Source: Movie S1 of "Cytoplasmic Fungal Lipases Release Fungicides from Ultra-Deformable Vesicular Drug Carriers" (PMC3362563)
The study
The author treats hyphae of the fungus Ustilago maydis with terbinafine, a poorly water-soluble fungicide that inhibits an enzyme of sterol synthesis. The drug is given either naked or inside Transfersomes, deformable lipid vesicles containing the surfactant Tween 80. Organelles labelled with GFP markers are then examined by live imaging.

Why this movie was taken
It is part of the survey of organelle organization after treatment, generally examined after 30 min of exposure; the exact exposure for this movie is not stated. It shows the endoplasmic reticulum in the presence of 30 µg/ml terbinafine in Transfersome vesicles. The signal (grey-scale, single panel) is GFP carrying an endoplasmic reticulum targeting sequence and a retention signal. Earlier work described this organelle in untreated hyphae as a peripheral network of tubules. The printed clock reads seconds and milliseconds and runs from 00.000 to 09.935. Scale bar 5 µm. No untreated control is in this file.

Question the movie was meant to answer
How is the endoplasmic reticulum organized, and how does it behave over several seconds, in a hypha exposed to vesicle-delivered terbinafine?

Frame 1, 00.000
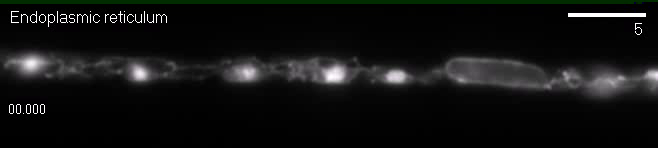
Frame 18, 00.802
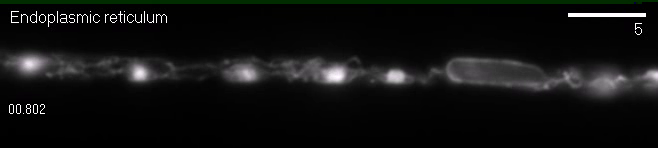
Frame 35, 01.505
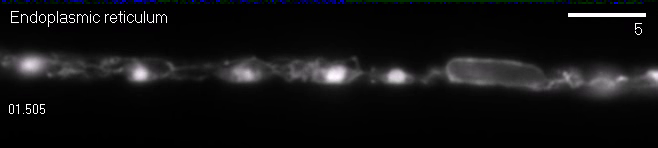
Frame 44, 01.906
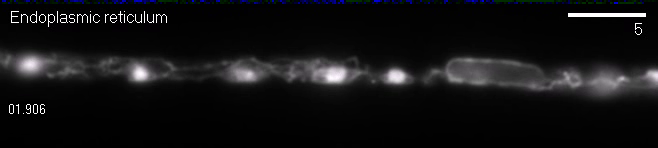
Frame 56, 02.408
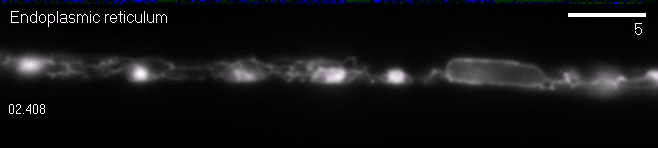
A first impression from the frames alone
ER marker sits in a spaced row of almost stationary compact bodies, with gaps that shorten toward the nucleus. Seen: four or five bright bodies on one side of the nucleus keep their positions for 10 s while the tubules between them flex. By eye against the scale bar, successive gaps from the farthest body toward the nucleus are about 7, 7, 6 and 4 µm. All but the farthest lie toward the lower cell edge, and most fine mesh lies toward the upper edge. Known from the background: untreated hyphae have a peripheral tubular network. Inference: even, graded spacing on one flank would suit bodies held at preset sites (cortical anchors, contacts with another organelle, or ER wrapped around serially arranged vacuoles) better than random clumping. They could be stacked or whorled ER, swollen lumen with retained GFP, or vacuoles that received marker. Terbinafine, the vesicles, Tween 80, marker overexpression and light stress are all possible causes. With so few gaps the gradient could be chance.

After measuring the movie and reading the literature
Collapsed ER clumps stay put; spacing rule unproven
In one drug-treated fungal cell the endoplasmic reticulum has gathered into micrometre-sized clumps, a change the source paper already reports; five clumps on one side of the nucleus barely move for ten seconds, and their seemingly tightening spacing toward the nucleus rests on four gaps and could be chance.

No second marker, photobleaching or untreated ER movie exists here, and four gaps in one hypha cannot establish a spacing rule. Those tests could not be run.

In a Ustilago maydis hypha given terbinafine in lipid vesicles, ER marker sits in compact bodies about a micrometre across, joined by thin tubules. The first reader saw a still, spaced row with gaps shortening toward the nucleus, and suggested preset anchoring sites.

Most of what was described is there. Gaps from the farthest body inward are 6.9, 6.7, 5.8 and 3.9 µm, and automatic picking gives the same order in 20 of 24 settings; the four most sensitive ones add smaller lumps and lose it. All five bodies on this side move less than 0.25 µm in ten seconds, but the out-of-focus one beyond the nucleus shifts and reshapes by about 0.66 µm. With contrast equalised, four of the five hold their pattern better than any mesh region; the fifth does not. Four of five lie slightly below the axis.

Preset anchoring does not follow. Two small puncta in the mesh are about as still, so stillness is not peculiar to the bodies. The gaps fall in this order by chance once in 24, and the pattern was noticed before testing. Evenness is unusual against a loose random layout but not if clumps must lie 3 µm apart. In the one Fig S1 hypha with a visible nucleus, gaps on one side also narrow, which favours the idea, yet its bodies lie on both edges, which does not. The paper's single electron micrograph shows an aggregate close to the cell edge, and its enlarged body has a darker round spot; contact with the cortex or another organelle therefore stays possible.

The bodies themselves are the paper's finding. It reports globular ER after terbinafine, cites this movie, and counts 20 cells: almost none are normal at 20-30 µg/ml in vesicles, or at 50 µg/ml naked, while all are normal at 20 µg/ml naked. Naked drug makes them, so vesicles and Tween 80 are not required. Control panels lack them. A lipase inhibitor largely prevents them, with minor disruption left at 100 µg/ml. The cause in this particular cell is inferred from those panels.

The nearest known result I opened is the source itself; stress whorls in yeast and organized smooth ER in plants are related. Only one hypha's numbers for spacing and stillness are left over. Measuring gaps, side and nuclear distance in many treated hyphae would decide the question.

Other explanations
1) Preset or graded sites, or anchoring at the cell cortex (about 10%). For: evenness beats random layouts at P 0.013 (no exclusion), 0.023-0.045 (1-2 µm exclusion), not at 3 µm (0.11); gaps keep their order in 20 of 24 picking settings; in 1 of 1 Fig S1 hypha with a visible nucleus gaps left of the nucleus also shorten, by eye 5.1, 3.3, 2.3 µm, though the bodies get dimmer; the single EM aggregate is near the cell edge. Against: the order has chance 1/24 one way, 1/12 either way, and was noticed before testing; the Fig S1 bodies lie on both edges; some Fig 1A bodies fill most of the width; small puncta are also still.
2) Mutual depletion, each clump draining ER nearby so another does not form close by (about 15%, overlaps the main explanation). Predicts evenness; untested.
3) Marker in vacuoles or ER wrapped on vacuoles (about 6%). For: Fig 1C dark spot and a pale compartment beside the Fig 1D aggregate. Against: Fig 1D is membrane, not a vacuole; Fig S1 vacuoles look broadly similar with and without drug. No co-label exists.
4) ER round vesicle-derived lipid droplets (about 4%). Against: naked drug makes the bodies; with URB602, small vesicle signals enter without collapsed ER. 100 µg/ml with URB602 still causes minor disruption.
5) Vesicle, Tween 80, marker or light alone (about 3%). Against: naked-drug and DMSO panels.
6) Artefact (under 2%), apart from B6's poor focus.

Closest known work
Nearest is the source, PMC3362563 (passages and the figures listed opened): same fungus, marker, drug and bodies. Left over as new: only the numbers for stillness and spacing in one hypha.
PMC8430881 (passages opened): plant smooth-ER bodies from an HMG-CoA reductase domain, joined to the network, large ones with limited motion. Same: large ER bodies joined to tubules. Differs: plant, overexpression, no drug, and no spacing in the passages read.
PMC4163648 (passages opened): ER stress in yeast makes whorls, some at the cortex, later taken into the vacuole. Same: fungal ER aggregates under stress. Differs: yeast, other stress; vacuolar uptake not tested here.
PMC2737311 (title and opening only): calnexin-induced organized smooth ER.
Other searches returned no report of spaced ER clumps in hyphae; the reference for untreated U. maydis ER was not found in the open collection.

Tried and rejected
B1 track in a check (crop cut the body) and the a check crop (reached the clock) were replaced by a check. Raw correlation as proof of stillness was replaced by the contrast-normalised version in a check, which weakens the claim for B3. Mean-square displacement was not used for or against anchors, as shape change shifts the centroid. The gap across the nucleus (13.8 µm) was left out because the nucleus fills it and B6 is out of focus. Figure spacings are by eye. The earlier statement that a lipase inhibitor removes ER change altogether was narrowed: minor disruption remains at 100 µg/ml.

